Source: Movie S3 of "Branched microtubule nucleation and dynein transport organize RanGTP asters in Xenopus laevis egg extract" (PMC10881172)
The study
The authors add active RanGTP to meiotic M-phase frog egg extract, which triggers microtubule nucleation, including branching from existing microtubules. They test how the motor dynein and branched nucleation together organise the microtubules, using imaging, dynein inhibitors and simulations.

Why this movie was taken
To film a nucleation factor and the microtubules together. Live epifluorescence. Columns: NEDD1 (left; green in merge), a component of the branching nucleation complex, labelled with an Atto488 antibody; MT speckles (middle; magenta in merge), from a low dose of rhodamine-tubulin that marks microtubules sparsely; merge (right). Top row: a RanGTP aster, apparently the control. Middle and lower rows: "feathers", structures formed with dynein inhibited; the text mentions vanadate and p150-CC1, but the rows are not labelled by treatment. Printed clocks run from 0 to about 117-119 s, varying by row. Printed scale bars: 20, 10 and 20 µm, top to bottom. The stated frame interval (2 s in the caption, 3 s in the methods) does not match this 19-frame file.

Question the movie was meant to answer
Do NEDD1 and tubulin speckles move in asters and in feathers, in which direction, and how do the two compare?

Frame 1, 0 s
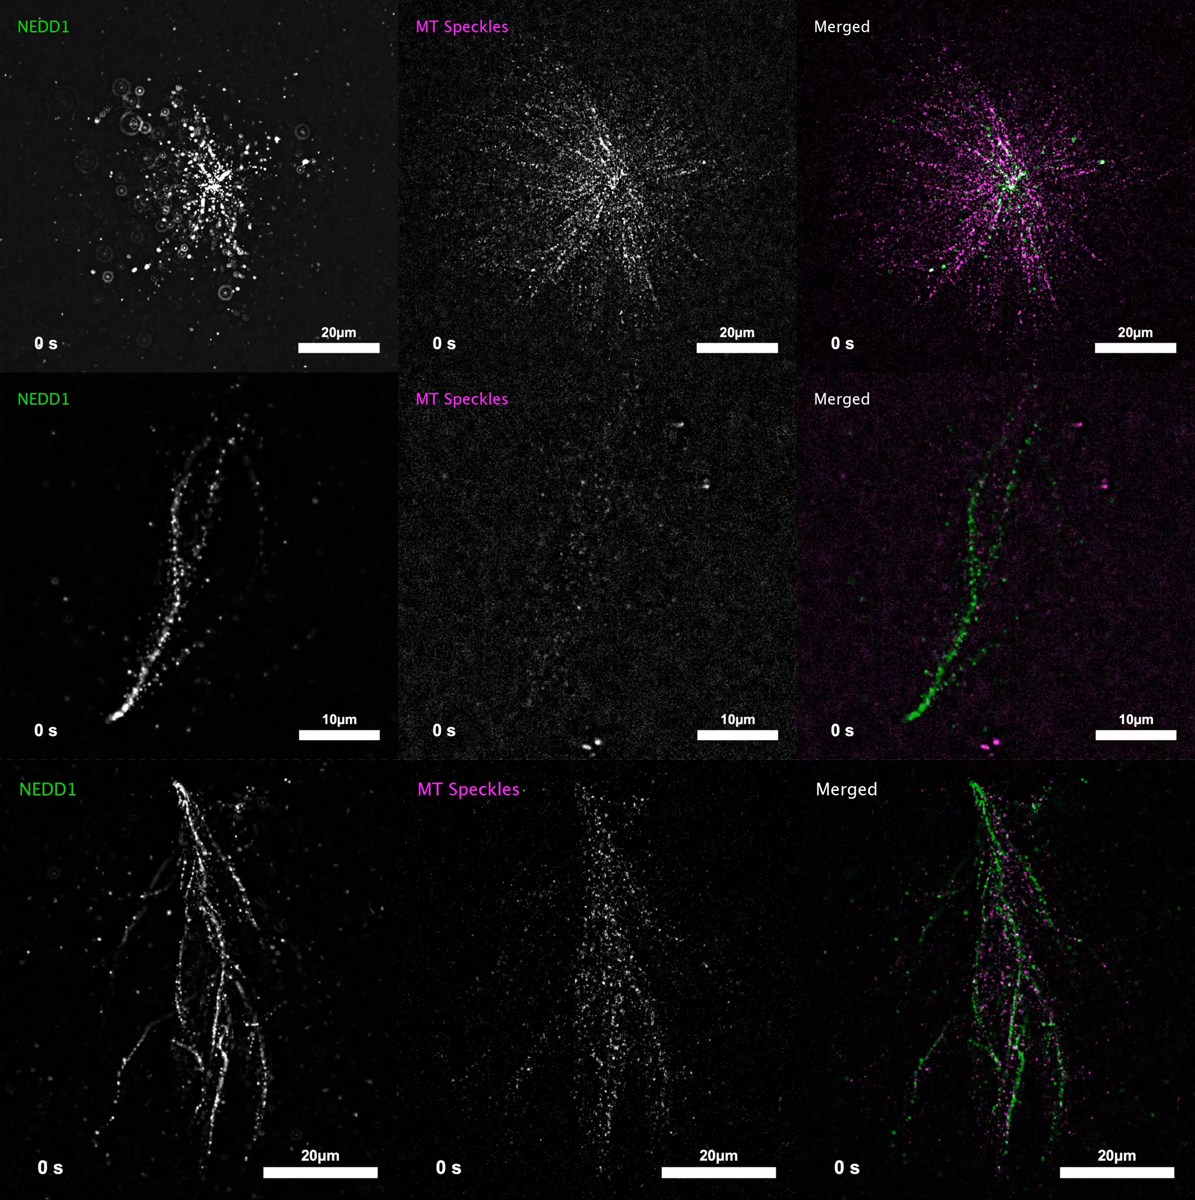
The system is a cytoplasm without cells, in which RanGTP drives microtubule nucleation. From other work, RanGTP frees factors such as TPX2 from importins, and augmin then recruits the γ-tubulin ring complex, through NEDD1, to the sides of existing microtubules. Daughters grow at shallow angles with the mother's polarity, so NEDD1 should mark nucleation sites and nearby minus ends. Dynein normally carries microtubules minus-end first and gathers those ends into a pole. Sparse tubulin speckles are fixed marks in the lattice, so their drift reports microtubule sliding rather than growth at the tips. The test is whether NEDD1 and lattice move together, and whether that needs dynein.

At time zero all three structures are already assembled. The aster has a compact NEDD1 focus with puncta scattered along its inner arms, while tubulin speckles radiate farther, to roughly 30 µm, which fits minus ends near the centre and plus ends outward. With dynein inhibited, microtubules form elongated feathers instead: NEDD1 lines bundles that converge at one narrow, dense end and splay at the other, as expected if branching continued without radial gathering. The narrow end is probably the minus-end side. Speckles are faint in the middle feather, so its lattice motion will be harder to read. One frame cannot show movement.

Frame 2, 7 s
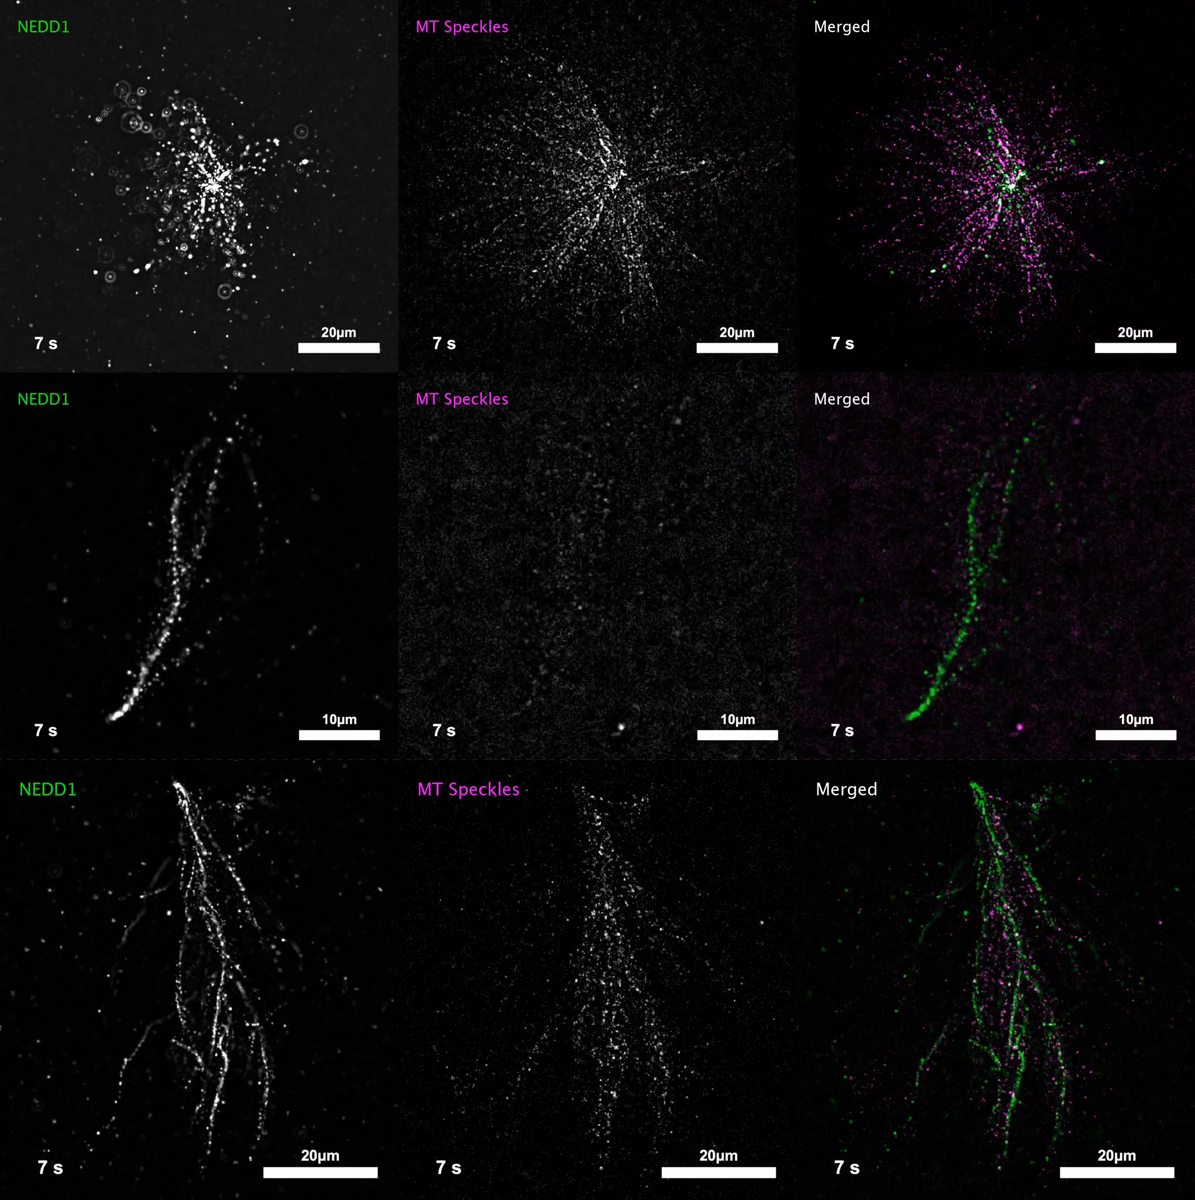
Even over 7 s the aster's network begins to shift as a whole. NEDD1 puncta and ordinary tubulin speckles both end slightly nearer the centre, by roughly 0.1 µm on the inner arms and 0.2 µm farther out. One step this small is near the measuring limit, but both markers share it, as expected if dynein pulls crosslinked microtubules minus-end first and their bound NEDD1 rides along. Two bright clusters on the arms, carrying both NEDD1 and tubulin signal, also move inward by only 0.1 to 0.2 µm. The compact focus and radial reach are unchanged, so any transport is slow compared with this interval.

In both feathers the NEDD1-lined bundles and dense narrow ends stay put, with no collapse into a focus, and their puncta and tubulin speckles reappear in place with no shared shift. In the middle feather, bright tubulin particles off the bundle disappear or shift, probably unattached aggregates drifting in the extract, so they do not report lattice sliding.

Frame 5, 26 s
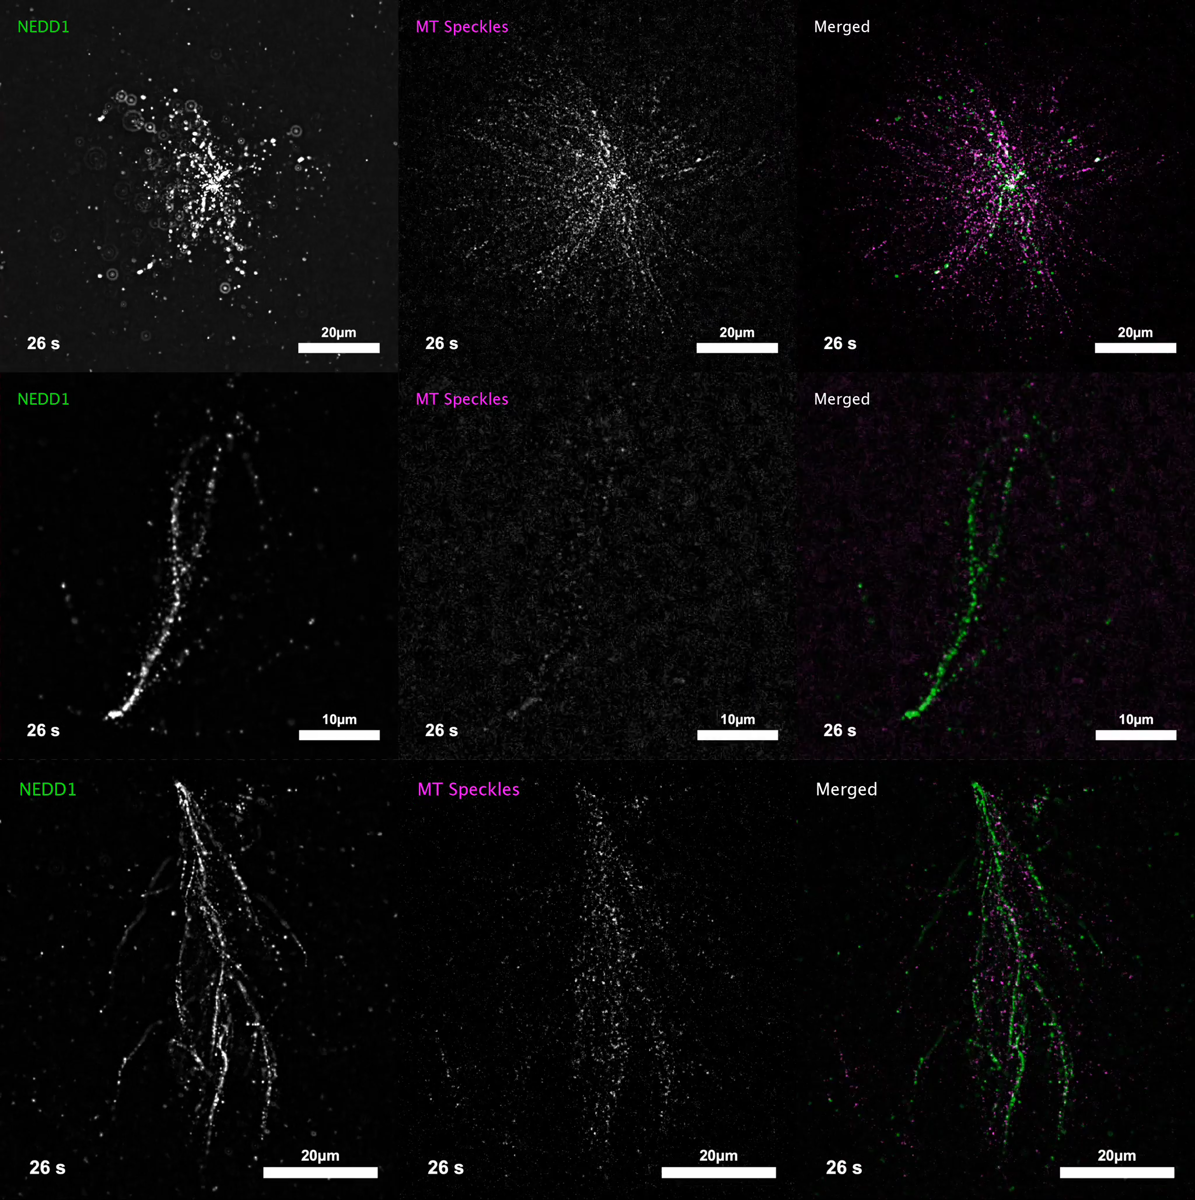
The aster is drawing its whole network toward the centre. NEDD1 puncta and ordinary tubulin speckles shift inward together over these 19 s, by about 0.2 µm near the focus, 0.4 to 0.5 µm at 10 to 20 µm out, and 0.5 to 0.8 µm on the outer arms. Outer material therefore moves at about 1.5 to 2.5 µm/min and inner material at under 1 µm/min, the pattern of a contracting network. Dynein pulling crosslinked minus ends together would produce it. Of the two large clusters carrying both NEDD1 and tubulin, the one on the side arm moves in by about 0.9 µm, slightly faster than its surroundings, and the one on the lower arm by about 0.4 µm. The aster's radial reach hardly changes, so peripheral growth and branching are probably replacing what moves in.

The feathers keep their NEDD1-lined bundles and splayed ends, with no gathering into a pole. Their NEDD1 puncta and tubulin speckles show no shared movement toward the narrow end, so the lattice appears still. In the middle feather, the narrow end carries nearly a fifth more NEDD1 and now shows a faint tubulin streak. Minus-end material may be building up there, although focus could produce the same change.

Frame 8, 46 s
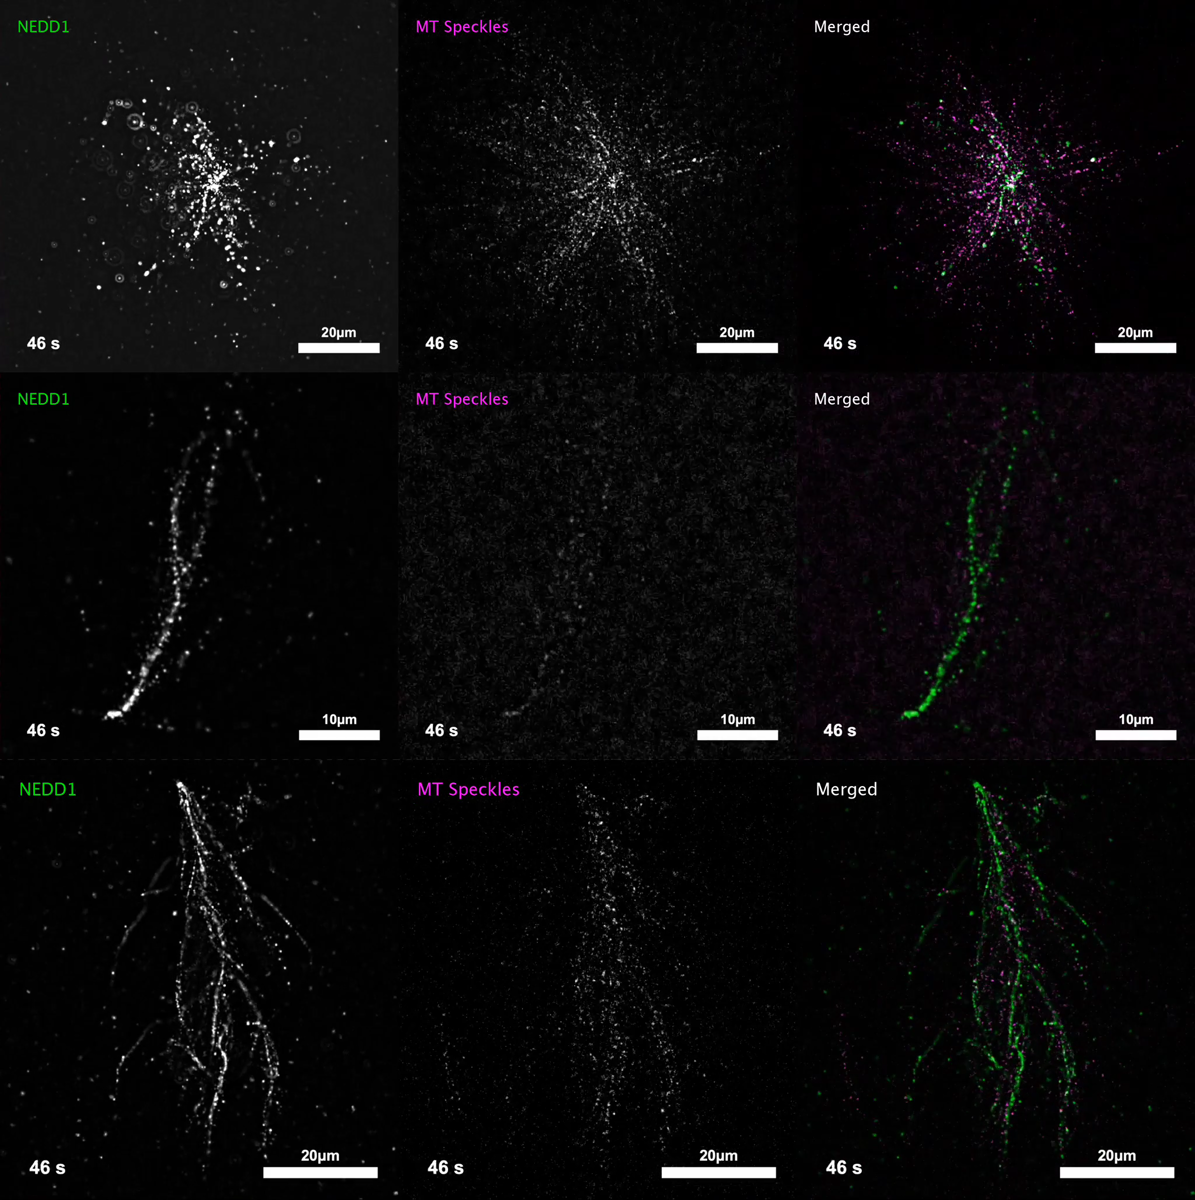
The aster keeps contracting at an even pace. NEDD1 puncta and tubulin speckles again move inward together over 20 s, from about 0.2 µm near the focus to 0.6 or 0.7 µm on the outer arms, so NEDD1 is probably carried by the sliding lattice, as dynein-driven gathering predicts. The large side-arm cluster carrying both NEDD1 and tubulin moves about 1 µm inward, near 3 µm/min, while the lower-arm cluster moves only about 0.4 µm. By contrast, a NEDD1 particle just beyond one arm moves outward by about 2 µm. It is probably unattached and drifting, so peripheral puncta should not be counted as transport without evidence that they ride a microtubule. The outer tubulin signal looks sparser, but focus and bleaching could explain that.

The feathers keep the same NEDD1-lined paths and splayed branches, so neither is gathering radially. Their NEDD1 puncta and tubulin speckles reappear where they were, without net sliding. The middle feather's narrow end shows no clear further NEDD1 buildup, which weakens the earlier suggestion of accumulation.

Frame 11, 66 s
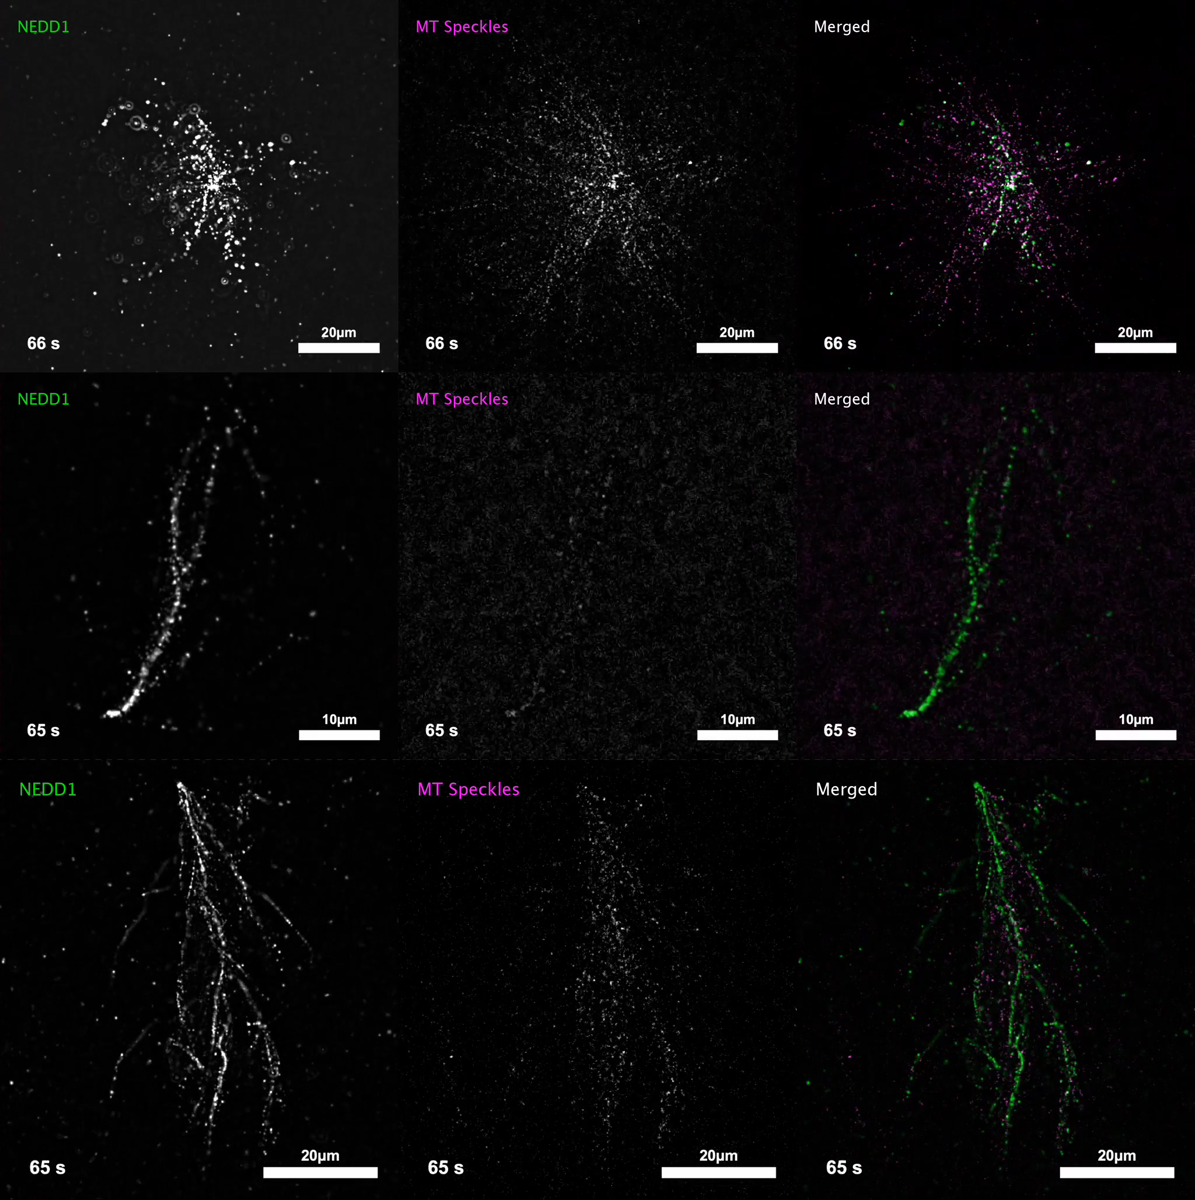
The aster's inward draw persists across all its arms. NEDD1 puncta and tubulin speckles move in together by about 0.2 µm near the focus and 0.6 to 0.7 µm on the outer arms, as expected if dynein keeps hauling crosslinked microtubules minus-end first. The large side-arm cluster carrying both NEDD1 and tubulin creeps about 1.2 µm toward the focus, near 3.5 µm/min, so it outpaces the network around it. The lower-arm clusters blur and fade, and several neighbouring NEDD1 puncta become faint or disappear while the compact focus remains. The blurring suggests that this arm is leaving the focal plane, though NEDD1 could also detach, so this loss is not evidence of transport. Tubulin at the arm ends waxes and wanes, probably through tip turnover plus focus changes.

Both feathers keep their dense narrow ends and NEDD1-lined branches in place, still without radial gathering after 65 s. A fixed outline could hide lattice flowing along it, but the tubulin speckles inside also hold their positions, so most of the lattice is probably stationary, as expected without dynein pulling.

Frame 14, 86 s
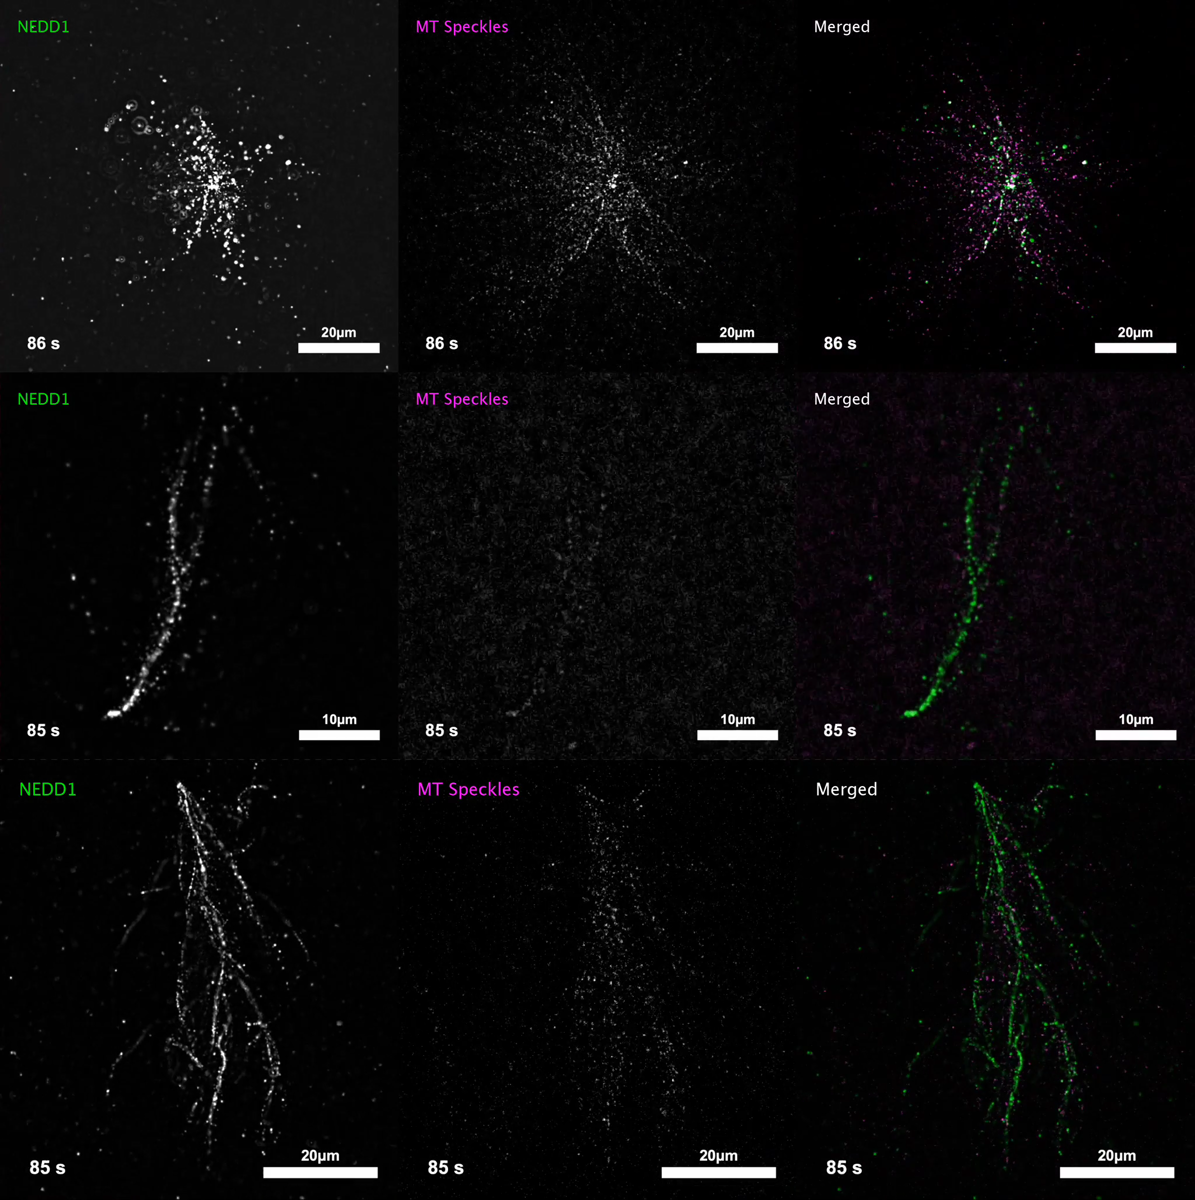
The aster continues to contract, with NEDD1 and tubulin still moving together. Both shift inward by 0.2 to 0.3 µm near the focus, about 0.4 µm in the middle of the arms and about 0.7 µm at the outer arms. Dynein probably supplies the pull. The side-arm cluster carrying both NEDD1 and tubulin moves roughly 1 µm closer to the focus, about 3 µm/min, much as before. The focus stays compact, and straight tubulin arms still extend about 30 µm, but outer NEDD1 is thinning, so growth and branching may be replacing only part of what slides in.

The feathers give a clear comparison. NEDD1 puncta on the bundles and side branches of both feathers stay in place, mostly within about 0.25 µm over 20 s, and tubulin speckles show no net movement toward the narrow end either. These nucleation complexes are probably bound to a nearly stationary lattice, as expected without dynein pulling. Slow sliding below a few tenths of a micrometre per minute, or brief runs by a few particles, remain possible. A NEDD1 spot beside the middle feather brightens and holds its place within a short row of puncta, so it is probably bound to an unseen side microtubule.

